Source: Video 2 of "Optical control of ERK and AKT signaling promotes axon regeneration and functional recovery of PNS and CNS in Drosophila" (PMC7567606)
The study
The authors build light-controlled versions of signaling proteins (optoRaf for the ERK pathway, optoAKT for the AKT pathway), characterise them in cultured mammalian cells, and then use them in Drosophila larvae to study how injured neurons respond.

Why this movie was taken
It is part of the basic test of the optoAKT tool in living BHK21 (hamster) cells. Cells carry two constructs: CIBN-EGFP-CaaX (green), whose CaaX tag anchors it to the plasma membrane, and CRY2-mCherry-AKT (red), in which AKT is fused to the blue-light-sensitive plant protein CRY2, the binding partner of CIBN. One channel is shown at a time, named at the top left, with a label giving light ON or OFF and the cycle number (up to cycle 5). During light periods, blue and green light (200 ms exposures) were given every 10 s; cells were kept in the dark for about 30 min between cycles. The printed clock is in seconds and probably restarts within the movie. Scale bar 10 µm.

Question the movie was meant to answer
Where in the cell is the red AKT fusion, and does its distribution depend on blue light over repeated cycles?

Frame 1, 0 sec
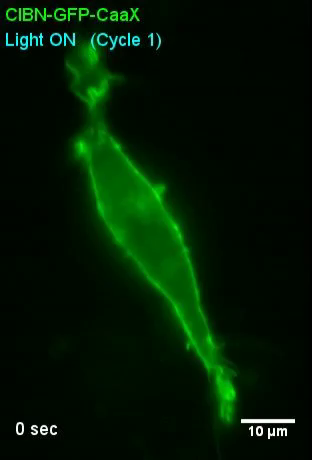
This BHK21 cell holds its membrane anchor, CIBN-EGFP-CaaX, at the cell surface, ready to capture AKT. The CaaX tail is lipid-modified (prenylated) by the cell's own enzymes and inserts into the inner leaflet of the plasma membrane. The anchor accordingly traces a sharp rim along the spindle-shaped body and is brightest at both tips and in small side protrusions, where membrane is probably folded or stacked. The fainter interior signal is probably membrane above and below the focal plane, plus some anchor on internal membranes, perhaps including the brighter mid-cell patch.

Normally, growth factors activate PI3K, which makes PIP3; AKT's PH domain binds this lipid, and at the membrane PDK1 and mTORC2 phosphorylate AKT, switching on survival and growth signalling. OptoAKT is designed to replace the lipid-recruitment step: blue light excites CRY2's flavin, CRY2 binds CIBN, and the attached AKT should be pulled to the membrane. In the dark, CRY2 reverts over minutes and should release it.

The experiment asks whether AKT makes that trip, and does so repeatedly. Here, at the start of cycle 1, only the anchor is shown, so AKT's location is still unknown. The blue exposure that excites EGFP also activates CRY2, so recruitment may be starting with this frame.

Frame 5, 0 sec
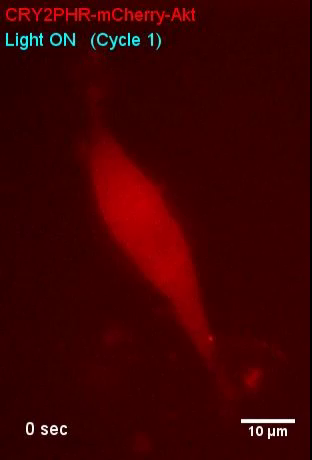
AKT is still free in the cell interior, not at the membrane: CRY2-mCherry-AKT fills the spindle-shaped body smoothly, with no rim where the CIBN anchor is concentrated. The cell itself has not changed; the movie has switched to the AKT channel at the same clock time. The signal is strongest in the thick middle and fades into the tips and side protrusions, the reverse of the anchor's pattern. That is what a soluble protein should do, since it follows cell volume, whereas a membrane protein follows surface area. No dark nucleus stands out, so some fusion may be nuclear, though cytosol above and below could mask exclusion.

CRY2 is therefore probably mostly unbound, and with little PIP3 AKT's own PH domain would not hold it at the surface either. If the first blue exposure has activated CRY2, capture is not yet visible; binding and diffusion to the membrane probably take seconds. This is the baseline for judging recruitment.

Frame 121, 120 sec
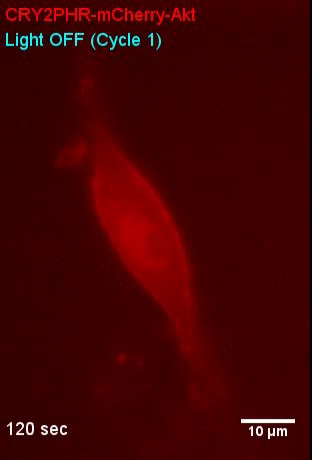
Blue light has pulled AKT to the plasma membrane, and in the dark the cell is now releasing it. The upper cytoplasm is already dimming at 10 s, a faint CRY2-mCherry-AKT rim can be traced by about 20 s along the edge where the CIBN anchor sits, and both changes level off by 60–90 s, as expected if soluble AKT diffuses to the surface and is trapped there. In another cell type, a CRY2 fusion reached CIBN-GFP-CAAX in under 10 s (PMC5309899).

The rim is still clear 30 s into darkness, but by 120 s it has softened, though not vanished. Excited CRY2 probably reverts thermally and lets go of CIBN one molecule at a time, so release lags behind the light switch. Green light for mCherry barely excites CRY2, so release can be watched; bleaching or focus drift could contribute to the fading.

A mid-cell pool resists depletion. It is an oval roughly 10 by 17 µm, about the size of a nucleus, and the anchor is not enriched there. Nuclear AKT beyond the anchor's reach therefore fits better than AKT bound to anchor on perinuclear membranes, although greater cell thickness could add to it. The movie shows recruitment, not AKT phosphorylation.

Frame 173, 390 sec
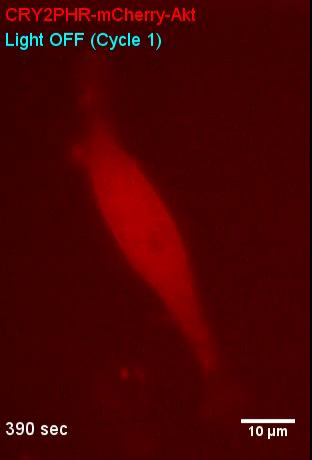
AKT has now gone back to the cell interior: after about six and a half minutes of darkness, CRY2-mCherry-AKT again fills the spindle smoothly with no clear rim. The release is gradual. Parts of the rim persist at 180 s, are faint by 240 s and are hard to find by about 330 s, as expected if each excited CRY2 reverts and lets go of CIBN independently. In other cells, this reversal also takes several minutes. The cytoplasm brightens as the rim fades, so AKT is being redistributed; bleaching alone would not do this.

The mid-cell pool now blends into the refilled cytosol. A dark spot of roughly 3 µm remains, too small to be the whole nucleus and probably a nucleolus or vacuole that excludes AKT.

The side protrusion shrinks and the lower process fills in, so the cell is also reshaping modestly; nothing here ties that to AKT. Release should end recruitment-driven signalling, but AKT already phosphorylated could stay active until phosphatases act.

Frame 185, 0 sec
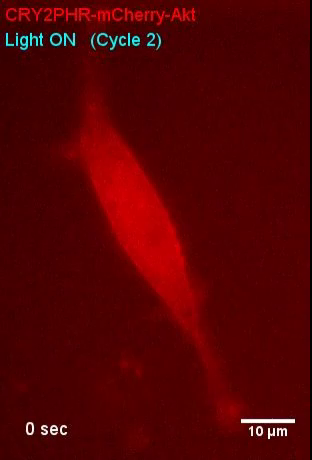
The cell still has its anchor in place as cycle 2 is labelled to begin, and AKT appears free in the interior, but the two images do not show the same moment. CIBN-EGFP-CaaX keeps the outline the cell had at the end of cycle 1's dark period, so it has reshaped little across the stated dark break of about 30 min. CRY2-mCherry-AKT fills a different outline at the same clock time, with a long, thin lower process that ends in a swelling and a more smoothly tapered body.

This AKT image was therefore probably not recorded together with the anchor, and the apparent reshaping cannot be placed in the dark break or credited to AKT.

What can be said about the switch comes from the last dark images of cycle 1, where AKT was already back in the interior: most CRY2 had probably reverted and let go of CIBN, and the fusion had not stayed clumped or trapped at the membrane. The brighter interior here is matched by a brighter background, so it is not evidence of new AKT. Whether the cell can recapture AKT is still untested.

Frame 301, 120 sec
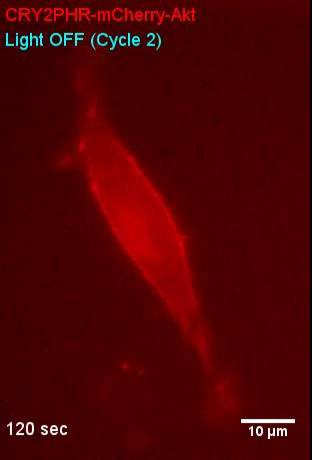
The same cell has recaptured AKT by the time this dark period opens, so the CRY2–CIBN switch survives a full cycle of binding and release. At 0 s of darkness CRY2-mCherry-AKT already forms a bright rim and the upper cytoplasm is depleted. The rim hardly weakens during the first minute; after 120 s it is softer but still continuous along much of the body, so release again lags behind the light switch.

The AKT images labelled as this light period show capture too, with cytoplasm dimming from 10 s and a rim by 20–30 s. However, their cell outline matches neither this cycle's anchor image nor the dark images that follow: the whole cell, its lower process and its protrusions change abruptly at the switch to darkness. They were therefore probably not recorded in this cycle, and their timing cannot be used as that of the second capture.

The mid-cell pool is again brighter than the depleted cytoplasm in the first dark images. Its recurrence fits a nuclear fraction that reaches the cytosol slowly, although greater cell thickness could contribute.

Within the dark images, a small spike emerges on one flank by 120 s, probably through ordinary edge remodelling; without an unlit control it cannot be credited to AKT.

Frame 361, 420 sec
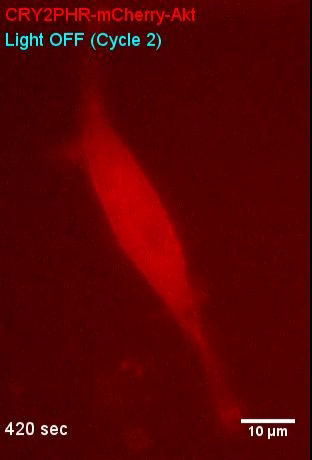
The cell has released AKT a second time, at about the same pace as in cycle 1, so one round of capture does not noticeably slow CRY2's reversion. Pieces of CRY2-mCherry-AKT rim remain at 180–210 s of darkness, only traces are left by 270 s, and from about 330 s the fusion fills the spindle without a clear edge. Half of the rim's excess is gone after roughly 3 min in both cycles. The cytoplasm toward both ends refills and the mid-cell pool merges into it, so AKT has redistributed rather than simply bleached.

A faint dark spot a few micrometres wide reappears mid-cell, as in cycle 1. Its return suggests a lasting structure that excludes AKT, perhaps a nucleolus, which would favour a nuclear share in the mid-cell pool.

The lower process, ragged early in this dark period, becomes smooth and continuous as AKT is freed. Its raggedness may partly reflect AKT having left its cytosol for membrane folds. The small flank spike fades by about 330 s, either by retracting or by losing its bound AKT, while a new faint haze appears about 10 µm farther down the same flank, probably a fresh protrusion.

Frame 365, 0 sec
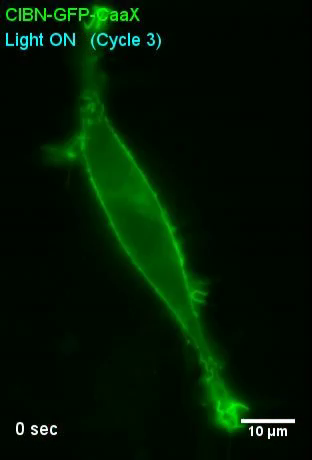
The cell has kept its docking sites through two rounds of capture and release: at the start of cycle 3, CIBN-EGFP-CaaX still forms a sharp rim around the body, with little sign of internalisation. Stable lipid anchoring probably explains this, since AKT binding and release should not remove the CaaX tail from the membrane. AKT itself is not shown, so a third capture is still untested.

The body outline closely matches the last AKT image, so it has reshaped little across the stated dark break. The anchor reveals thin, finger-like protrusions low on the flank, where AKT showed only a faint haze late in cycle 2. Such thin fingers hold little cytosol, so unbound AKT barely marks them. They lie about 10 µm below the cycle 2 spike, where the anchor now shows only a low bump, so that spike probably did retract. The anchor also shows the lower process and its tip covered in membrane folds, so the ragged look during cycle 2 was probably AKT decorating these folds while its cytosol emptied.

A diffuse mid-cell anchor patch persists, probably perinuclear endomembrane, where CaaX proteins are commonly processed and trafficked.

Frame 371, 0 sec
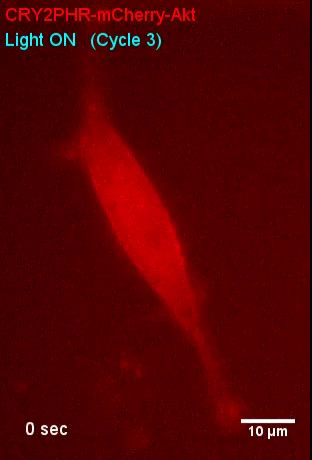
AKT is back in the cell interior for a third baseline, so two rounds of capture have left no obvious pool stuck at the membrane or clumped. CRY2-mCherry-AKT fills the spindle with soft edges and no continuous rim, while the CIBN anchor outlines the same body sharply at the same clock time. The docking sites are in place, but most CRY2 is probably still in its dark, non-binding state.

This AKT image repeats the one already shown as the start of cycle 2. It fits here and not there: its outline matches both this cycle's anchor and the end of cycle 2's dark period. This is therefore the real baseline, and no baseline image from cycle 2 itself has been shown.

The finger-like protrusions are crisp with the anchor but only a faint haze with AKT, because their tiny volume holds little soluble protein. The folded process and its tip likewise carry only weak, smooth AKT signal.

The raised background prevents judging whether the fusion has been lost or bleached. A third capture remains to be seen.

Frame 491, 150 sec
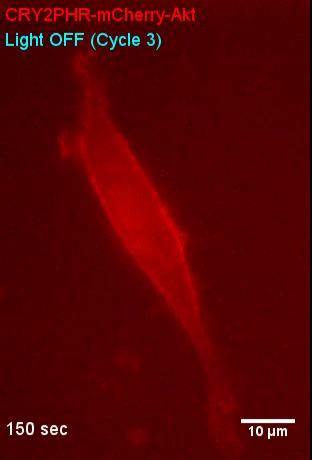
The cell has captured AKT a third time, so neither the anchor nor CRY2 appears worn out by two earlier rounds. The upper cytoplasm starts to dim at 10 s of light, a CRY2-mCherry-AKT rim is visible by 20–30 s and sharp by 60–100 s. The cytoplasm takes about 20 s to lose half of what it will lose, against about 10 s in cycle 1, a small difference that focus could explain.

These light-period images are the ones already shown under cycle 2, time point by time point. They match this cycle's anchor and run straight into its dark images, so they belong here; the two labelled light periods are one capture, not two.

In darkness the rim remains crisp at 30 s and is softer but still traceable at 150 s, consistent with slow CRY2 reversion.

AKT also lights up the finger-like protrusions that were only a haze at baseline. Their membrane was already in place, so binding to CIBN, rather than new outgrowth, probably explains their appearance. One spike near the lower process then vanishes by 30 s of darkness while the nearby rim stays bright, which points to retraction, and a small bump appears farther up that edge. The lower process also extends. This remodelling cannot be tied to AKT without an unlit control.

The mid-cell pool again resists depletion.

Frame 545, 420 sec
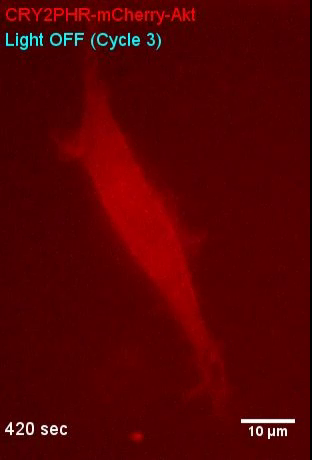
The cell releases AKT a third time at about the same pace as before, so CRY2's dark reversion shows no clear slowing after repeated use. The CRY2-mCherry-AKT rim is still distinct at 180–210 s, reduced to fragments by 270–300 s and essentially gone by 360–420 s. A focus shift may add to the softening, but the cytoplasm toward the upper end refills and the mid-cell pool blends into it, which supports redistribution.

The cell also reshapes its edge in the dark. The bump on the body's flank extends into a faint, thin protrusion, while the forked one opposite narrows to a spike. Because the flank protrusion lengthens as bound AKT is leaving, it probably reflects real outgrowth, most likely actin-driven. The lower process shortens, opens into a loop and sends out a side branch. Since it becomes more ragged during release, AKT depletion from its cytosol cannot be the general explanation I suggested in cycle 2.

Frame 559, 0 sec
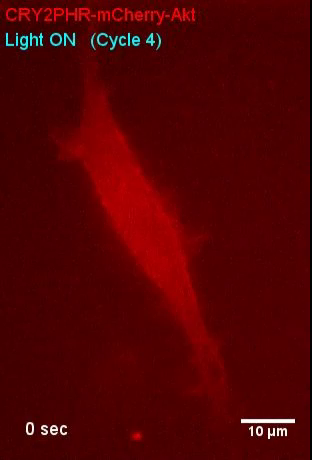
The cell starts cycle 4 with AKT free again, so three rounds of capture have left no obvious membrane-bound pool. CRY2-mCherry-AKT fills the spindle evenly without a continuous rim, while CIBN-EGFP-CaaX keeps a sharp, somewhat beaded rim around the same body. The beads are probably small membrane folds. CRY2's dark reversion, not loss of docking sites, therefore best explains the release; a fourth capture is untested.

The anchor shows the flank protrusion as a ribbed, membrane-covered fan ending in a spike, which supports real outgrowth in cycle 3, probably on actin bundles. It also fills the gap in the lower process where AKT is sparse. My earlier "loop" was thus probably a thin sheet or an AKT-excluding compartment, not an opening through the cell.

The cell's shape otherwise barely changes across the stated 30 min break, despite active remodelling before it. Slower remodelling in darkness is possible, but there is no control, and edges could have moved out and back unseen.

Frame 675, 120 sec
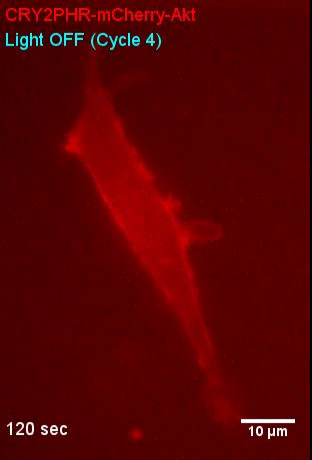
The cell has captured AKT a fourth time, so CRY2 and its CIBN docking sites still work after three rounds. A CRY2-mCherry-AKT rim forms within 30 s of light and stays clear through 130 s, while cytoplasm toward the upper end dims relative to the mid-cell pool. After 120 s of darkness the rim is softer but traceable, as before, consistent with slow CRY2 reversion.

AKT also collects on a spot about 1–2 µm wide inside the lower body, at the site where the anchor showed a spot when this cycle began. It is probably an endosome or other internal membrane that carries CIBN and so captures AKT too.

The cell edge is also very active. AKT first lights up the ribs of the existing flank fan; the fan then broadens and, in darkness, becomes a longer, hollow-looking loop. This is probably a thin ruffle or bent protrusion, with AKT bound along its edges and little cytosol inside. A neighbouring tuft becomes prominent, the forked protrusion opposite compacts, and a faint process extends near the upper tip. The lower side branch curls, then retracts. Actin turnover probably drives this. Recruiting CRY2-AKT made C2C12 cells ruffle (PMC4589684), but that link is untested here.

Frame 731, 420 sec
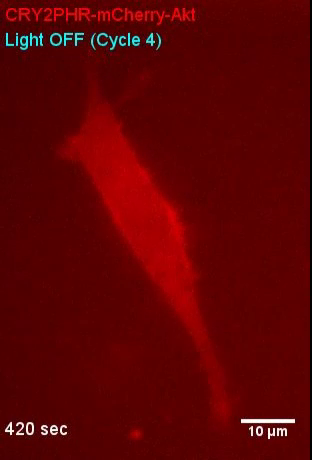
The cell releases AKT a fourth time at much the same pace, so CRY2's dark reversion still shows no clear fatigue. The CRY2-mCherry-AKT rim persists at 180–210 s, is patchy by 270 s and has mostly gone by 330 s. Meanwhile the cytoplasm brightens and the hollow-looking lower process fills in, as expected if AKT returns to the cytosol.

One stretch of flank stays bright at 420 s. It lies where the looped protrusion collapsed, so folded membrane or extra cell thickness probably explains it better than locally slower unbinding.

The loop shortens by 180–210 s while the nearby rim is still bright, which indicates real retraction; its later thin spike could partly fade through AKT loss. On the opposite edge, the compact protrusion opens outward into a small loop by 270 s, then blurs. Simultaneous retraction and outgrowth under the same falling membrane AKT suggests that local actin turnover, rather than overall recruitment, sets where edges move.

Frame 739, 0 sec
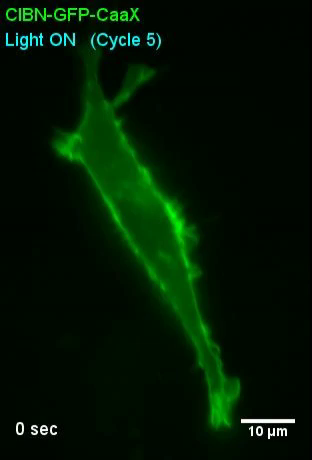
The cell enters cycle 5 with its docking sites intact: CIBN-EGFP-CaaX still outlines the body sharply after four rounds of capture and release. AKT is not shown, so a fifth capture is untested.

The flank stretch where AKT stayed bright at the end of cycle 4 is also rich in anchor and carries small tufts. This supports folded membrane there, probably left by the collapsed loop, although the denser docking sites could also have held some residual AKT. Near the upper tip, the faint AKT process proves to be a membrane-covered fan on a narrow stalk, too thin to hold much soluble protein.

Anchor patches flank a dimmer mid-cell zone, probably endomembrane beside the nucleus, which would favour a nuclear share in the AKT pool that resists depletion.

The outline again closely matches the last AKT image. My suggestion of slower remodelling in darkness is weak, because the hidden break between these images cannot be verified from the clock.

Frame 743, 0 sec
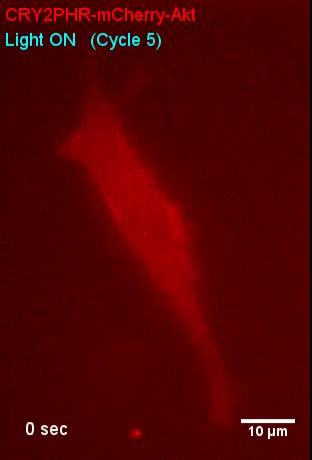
The cell begins the fifth light period with AKT released into its interior, so four rounds of capture have left no continuous membrane-bound pool. CRY2-mCherry-AKT fills the body and lower process with soft edges, while the CIBN anchor outlines the same shape sharply at the same clock time. Docking sites are therefore available, and most CRY2 is probably back in its non-binding dark state.

The anchor-rich flank that stayed bright with AKT in cycle 4 is still about 1.3 times as bright as the interior, nearly as much as at 420 s of darkness, although this image is slightly out of focus. An excess that outlasts a stated dark break of about 30 min is hard to explain by CRY2 that simply has not reverted yet. Cytosol held in the folds and extra thickness there explain it better, although some longer-lived binding cannot be excluded.

The fan near the upper tip and the flap beside the lower tip hold only a faint AKT haze, as expected for thin sheets with little cytosol. The broader protrusion near the upper end fills with AKT, so it probably contains more. The raised background rules out judging bleaching or loss, and a fifth capture is untested.

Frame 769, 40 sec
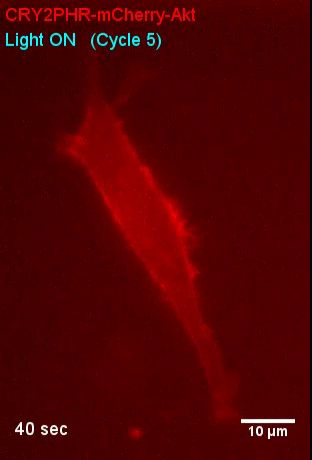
The cell has captured AKT a fifth time, so neither CRY2 nor its CIBN docking sites are exhausted by four rounds. A CRY2-mCherry-AKT rim is visible by 10 s, after only one or two blue pulses, first along the anchor-rich flank and then more clearly on the opposite side by 30–40 s. Folded membrane there probably offers more CIBN per length of edge. A protein this size should cross a few micrometres of cytosol within seconds, so photoactivation and binding, rather than diffusion, probably set the pace.

The focus also seems to sharpen between 0 and 10 s, so the soft baseline edge partly reflects blur, more than I allowed. Still, the rim keeps gaining on the cytoplasm through 40 s, and the upper body dims relative to mid-cell, which supports real redistribution.

The broader upper protrusion changes from evenly filled to bright-edged as AKT moves onto its membrane. Fine spikes on the flank become clearer by 30 s; AKT binding to existing tufts probably explains most of this, though some outgrowth is possible.

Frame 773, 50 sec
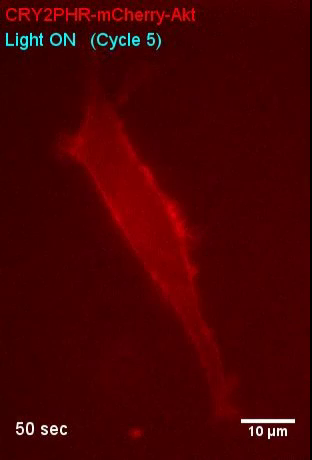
The cell is still loading AKT onto its membrane, and capture now shows along the lower process as well as the body. CRY2-mCherry-AKT filled this process almost evenly at 40 s; by 50 s it traces both edges, with a dimmer core, and the adjoining lower body edge is also better defined. A narrow process has much membrane for its volume, so its cytosol should empty readily. Its later rim may reflect fewer anchor-rich folds than on the flank, or simply a shift in focus. The background dims too, so only the gain of rim over neighbouring cytoplasm counts as evidence of movement.

On the anchor-rich flank, several fine spikes shrink to one or two thin ones while the rim beneath stays bright. Loss of bound AKT is unlikely with the light on, so the spikes probably retracted or swung out of focus; their visibility therefore depends on more than AKT binding. The mid-cell pool still persists.

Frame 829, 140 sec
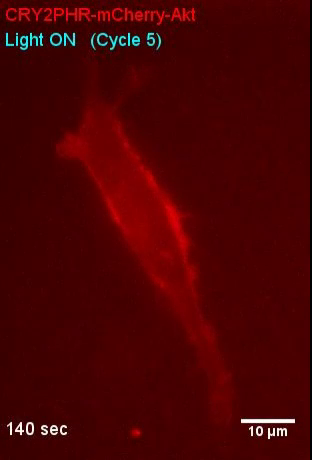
The cell is holding AKT at the membrane, and capture seems to be nearing a plateau: the CRY2-mCherry-AKT rim gains only modestly after about 60 s, while the upper cytoplasm dims a little further and leaves the mid-cell pool more distinct. Repeated pulses probably re-excite CRY2 faster than it reverts, so the remaining pool may be AKT that reaches the anchor slowly, as nuclear AKT would.

The membrane itself is moving. A new spike stands out on the anchor-rich flank by 90 s, while the one below shrinks by 130 s. The rim was already loaded, so this is probably actin-driven turnover rather than new binding. The upper protrusion swells from a narrow tuft into a rounded lobe, and the lower tip becomes blunt.

By 130–140 s a small ring or streak shows below mid-cell, within about 1 µm of an internal patch that carried anchor when this cycle began, and close to the spot that captured AKT in cycle 4. It is therefore probably a CIBN-bearing internal membrane loaded with AKT; its late appearance may partly be a shift in focus. Nothing shows it moving inward from the surface, so there is no need to invoke a new macropinosome.

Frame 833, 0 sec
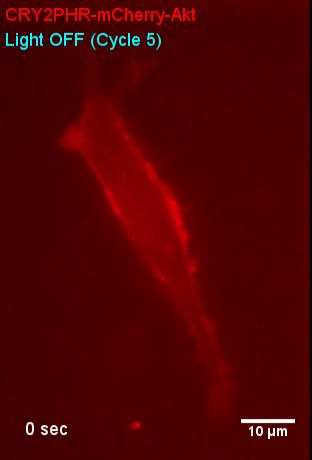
The cell still holds its AKT at the membrane as the fifth dark period opens, because ending the light does not itself break the CRY2–CIBN bond. CRY2-mCherry-AKT keeps a bright rim along both sides of the body and the upper cytoplasm has not visibly refilled, so release has barely begun, if at all. Each excited CRY2 must still revert on its own, which took minutes in earlier cycles. This is the starting point for judging the fifth release.

The whole field, debris included, has shifted by about 1.5 µm, so the cell as a whole has not migrated. Against that shift only details of its edge differ. The flank spike has nearly gone while the rim beneath it stays bright, so retraction or loss of focus explains this better than unbinding. The upper lobe is more compact, and a small knob lower on the flank is more distinct, probably through continuing actin turnover. The restarted clock does not show how long this took.

The internal AKT patch below mid-cell looks more like a streak than a ring but stands out from its surroundings as clearly as before. Like the rim, it keeps its AKT as the light ends, as expected if CIBN on an internal membrane holds it.

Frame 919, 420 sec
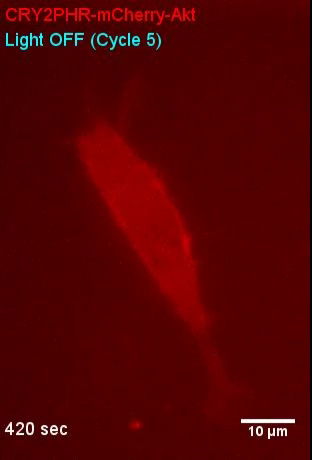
The cell releases AKT a fifth time at much the same pace, so the CRY2-CIBN switch still works in both directions with no clear fatigue. The CRY2-mCherry-AKT rim is strong at 60 s, blurred at 120 s largely by focus, still distinct at 210 s, thin by 270 s and mostly gone by 360 s. The upper cytoplasm brightens by 210-270 s and evens out with mid-cell, as expected if CRY2 reverts and frees AKT into the cytosol. The internal patch below mid-cell keeps its AKT for about 150 s and has lost it by 270 s, so it behaves as another CIBN dock.

A short stretch of the anchor-rich flank stays bright at 420 s, as in cycle 4. Folded membrane there could hold cytosol and residual AKT together; the movie does not separate them.

The cell also pulls in its upper end by about 4 µm, starting at about 330 s and mostly after 360 s, leaving faint strands that may be retraction fibres. The upper lobe shrinks into the body, while the lower body broadens above a thinner process. Actomyosin contraction probably drives this; thickening may add to the late brightness, but the earlier refilling precedes it.

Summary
BHK21 cells normally recruit AKT to the plasma membrane through PIP3. Here, CIBN-EGFP-CaaX provides a lipid-anchored docking site, and blue light makes CRY2 bind it, bringing the attached AKT along. At the start of each recorded light period, CRY2-mCherry-AKT fills the cell interior without a continuous rim, while the anchor outlines the surface. In light, the upper cytoplasm starts to dim by about 10 s, a rim is visible within 10-30 s, and both changes mostly level off by 60-100 s. In darkness, AKT leaves slowly: the rim is softer at 120 s, persists in part at 180-210 s, is patchy or thin by 270 s and mostly gone by 330-360 s. Half of the rim's excess is lost in roughly 3-4 min, in line with the 5 min reported for another CRY2 fusion leaving CIBN-GFP-CAAX (PMC5309899). The cytoplasm refills meanwhile, so AKT is redistributed, probably because each CRY2 reverts independently.

The light period labelled cycle 2 repeats the images of cycle 3, and their cell outline fits cycle 3. The movie therefore shows four separate captures and five releases. A second capture must still have happened, because cycle 2's dark period opens with a rim. The cell shows no clear fatigue, while its protrusions remodel and its upper end pulls in by about 4 µm late in cycle 5.

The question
The AKT fusion sits mainly in the cell interior before light, moves to the plasma membrane during blue light, and returns in darkness. For this cell the movie shows both steps in cycles 1, 3, 4 and 5, and the return alone in cycle 2. The key evidence is the AKT frames at 0 sec ON (diffuse), 30-100 sec ON (rim with dimmer cytoplasm), 120 sec OFF (rim softening) and 390-420 sec OFF (mostly diffuse), with the anchor frames at 0 sec marking the membrane. Focus shifts and uneven background limit precise kinetics. The movie does not show AKT phosphorylation or signalling, and a control without CIBN would be needed to prove that CIBN is the dock.

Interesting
1. A mid-cell AKT pool resists depletion in every cycle. In cycle 1 it is a nucleus-sized oval that is not enriched in anchor and encloses a dark, nucleolus-like spot. In another BHK21 cell of this study, whose nucleus is marked by FOXO3-EGFP, the AKT fusion over the nucleus is about 0.9 times as bright as over the cytoplasm, so it is not clearly excluded. Confidence in the pool is high; in a nuclear source, moderate, because thickness also contributes. Test with a nuclear dye, confocal sections and an export-signal-tagged fusion.

2. AKT also loads onto and leaves a small internal patch in the lower body in cycles 4 and 5, at or close to where the anchor shows a patch. Some CIBN probably sits on endosomes or other inner membranes, so light recruits AKT there too. Confidence is moderate, because focus varies. Test by simultaneous imaging of AKT, anchor and endosome markers.

3. One anchor-rich flank stays bright at 420 s of darkness in cycles 4 and 5, and still does at the cycle 5 baseline after a long dark break. Folds or thickness therefore explain it better than slow CRY2 reversion. Confidence is moderate to low. Test with a free cytosolic marker and a membrane dye.

4. Protrusions extend and retract in both light and darkness, and the upper end withdraws late in cycle 5. Actin turnover and actomyosin contraction are likely causes; AKT signalling is possible, since CRY2-AKT recruitment makes C2C12 cells ruffle (PMC4589684), as is light stress. The movement is clear, its cause is not. Test with unlit cells, kinase-dead AKT, CRY2-mCherry without AKT, an actin reporter and myosin inhibition.

